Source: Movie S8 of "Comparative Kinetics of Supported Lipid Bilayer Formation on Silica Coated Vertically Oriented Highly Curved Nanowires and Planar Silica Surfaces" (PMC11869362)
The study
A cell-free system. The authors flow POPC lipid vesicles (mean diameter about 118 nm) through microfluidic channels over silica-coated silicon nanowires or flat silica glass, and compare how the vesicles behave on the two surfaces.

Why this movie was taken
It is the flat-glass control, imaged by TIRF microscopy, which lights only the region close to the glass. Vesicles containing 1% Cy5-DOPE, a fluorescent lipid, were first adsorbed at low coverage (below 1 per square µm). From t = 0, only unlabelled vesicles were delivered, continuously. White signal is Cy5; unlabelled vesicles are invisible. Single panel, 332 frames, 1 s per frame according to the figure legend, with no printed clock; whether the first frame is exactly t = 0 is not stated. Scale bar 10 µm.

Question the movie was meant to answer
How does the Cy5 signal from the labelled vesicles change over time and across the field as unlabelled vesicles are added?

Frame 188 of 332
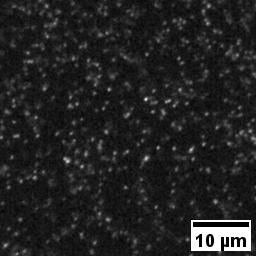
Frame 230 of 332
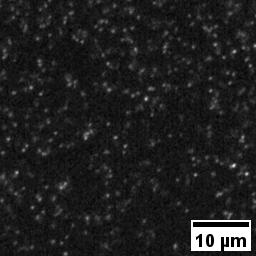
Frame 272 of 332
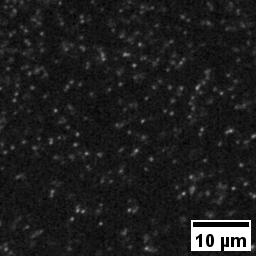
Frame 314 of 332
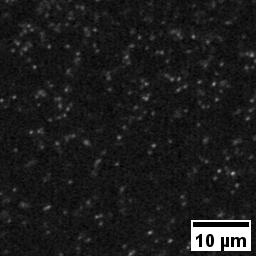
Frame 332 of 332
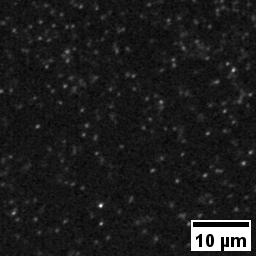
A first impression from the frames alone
Paired sites repeatedly capture and release dye lipids, apparently from earlier than the notes recorded. Seen: one or the other site carries a spot at the same position in sampled frames 218, 246, 256, 272, 275, 284, 294, 303 and 313, and both do in frame 332. The site nearer the lower edge is by far the brightest spot at frames 294 and 303; the other is bright at frames 246 and 332. The notes found several dyes' worth of signal, dark intervals and recovery. Delivered vesicles carry no Cy5 and bleaching cannot brighten a site, so mobile dye must arrive. Inference: possible causes are a pinned bilayer defect, a membrane bud or tube, or a vesicle still joined to the bilayer by a neck that opens and closes. Chance passage is unlikely to pick the same two places so often.

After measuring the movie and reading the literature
Fixed spots on glass repeatedly trap lipid dyes
In one movie of a lipid film on glass, two fixed spots repeatedly light up and go dark, at times holding about five dyes' worth of light, as if they trap and release drifting dye-tagged lipids, although no new dye is added.

When a supported lipid bilayer forms, its dye-tagged lipids should wander freely. In this planar control the bright vesicles convert to bilayer around frames 152-160, and afterwards most spots differ from one second to the next. The first reader noticed two places, 3.2 µm apart, that keep lighting up. That is real. Averaging frames 168-332 leaves 15 fixed points. The two named sites exceed the random threshold in 59% and 28% of frames, against at most 18% at 3,000 random places; an all-pixel map agrees.

The signal rises from dark. Plateaus elsewhere suggest about 680 counts per dye. The lower site is near zero at frames 229-239, climbs from 33 at 283 to 2,821 at 288, stays at about two to five dyes until 308, empties, and refills at 325. The upper site had no vesicle before conversion, is mostly silent to 238 and reaches 3,078 at 248. Only unlabelled vesicles are supplied and bleaching cannot add dye, so capture and loss of mobile dye-lipids is the natural inference; individual arrivals were not seen. A strict refill test passes the lower site only, 1 of 15.

'Paired' is not supported: the traces are uncorrelated and two pairs that close are expected among 15 points. Sites (225,189) and (86,154) also gain multi-dye signal from darkness, but fail the strict test; several others are old vesicles or single stuck dyes. 'From earlier' holds for the lower site, which first fires at frame 154 as the bilayer front passes.

The trap itself is untested. The lower site averages 1.3 dyes at about 0.16 mobile spots per µm². Without affinity this needs roughly 3-8 µm² of hidden membrane; one 118 nm vesicle offers 0.044 µm². A plain vesicle on a flickering neck is a poor fit. A sticky pinned defect or bilayer-glass contact is favoured at about even odds; a fold or tube, or a multi-dye object docking repeatedly, remains possible. Multi-dye jumps hint at cooperative capture, but the test depends on dwell time and ignores noise.

Neither other planar movie repeats it above chance. The paper plots four other regions, reports a 12% immobile fraction and does not mention these sites. Transient trapping, curvature enrichment and dye sticking to glass are known. What is left is a clear single-movie example of one place filling and emptying repeatedly.

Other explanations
1. Single blinking cluster or vesicle remnant. FOR: several of the 15 sites, e.g. (146,99), are old vesicles bleaching stepwise. AGAINST: site 205 shows no vesicle before conversion and site 223 is dark for about 75 frames; both then reach 4-5 units more than once. About 0.05.

2. Chance passage of mobile dyes. AGAINST: occupancy 3.3 and 1.6 times the random maximum. Below 0.01.

3. Ordinary vesicle with a flickering neck, no affinity. FOR: abrupt rises and losses. AGAINST: needs 60-180 times too much area (estimate). About 0.05.

4. Tube, fold or multilamellar reservoir. FOR: several dyes, multi-dye steps, slight position scatter. AGAINST: several µm² in a diffraction-limited spot, and TIRF dims distant membrane. About 0.2.

5. Multi-dye object (aggregate or detached labelled vesicle) docking and leaving. FOR: jumps of several units in 1-2 frames. AGAINST: mobile spots above 2,700 counts are 0.003% of 31,814, yet the same place would be chosen repeatedly. About 0.15.

6. Drift or duplicated frames: excluded. Saturation affects early frames only.

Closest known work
Nearest opened: PMC4704007 (passages): single DiD in supported bilayers; immobile and mobile molecules coexist and tracked DiD may sometimes be trapped for a few steps, as seen for proteins in the same bilayer. Same: transient trapping. New here: repeated multi-dye filling and emptying of one place, at 2 of 15 fixed places.

PMC11869362 (source, opened): mobile-dye fluctuations and a bulk 12% immobile fraction; no individual recurring sites.

PMC5371976 (passages): labelled DHPE accumulates at 28-55 nm radius bumps and single molecules are confined there. Differs: engineered curvature.

PMC11957375 (passages): single DOPE tracking on silica-supported bilayers; broad mobility but no localized slow spots. Differs: localized sites here.

PMC3774629 (passages): dye chemistry drives non-specific binding to glass; no bilayer refill.

PMC5222840 (passages): review of membrane pinning.

PMC5449048 (abstract only): substrate effects on supported bilayers. High-speed tracking of pinned lipids on glass is recalled from memory only; search 28 did not return it.

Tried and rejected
Coupling of the two sites: none (r = 0.09, p = 0.41). Local dye supply as the switch: inconclusive. Dye cover around site 223 was high (0.147) in the dark gap 229-239, but the second window tested (312-324, 0.043) was partly occupied (312-316), so it was not a clean dark gap. Dark gaps as proof of a gate: not needed at site 223. Strict refill test: site 205 and the other 13 sites score zero. FRAP repeat: first disc mask too small; the wider one gives 7 sites in 361 µm² against 427 in 4,911 µm² outside, so most fixed spots there look like stuck dye that does not refill; refill test not above chance. Movie S4 too dense. One failed script was not used.

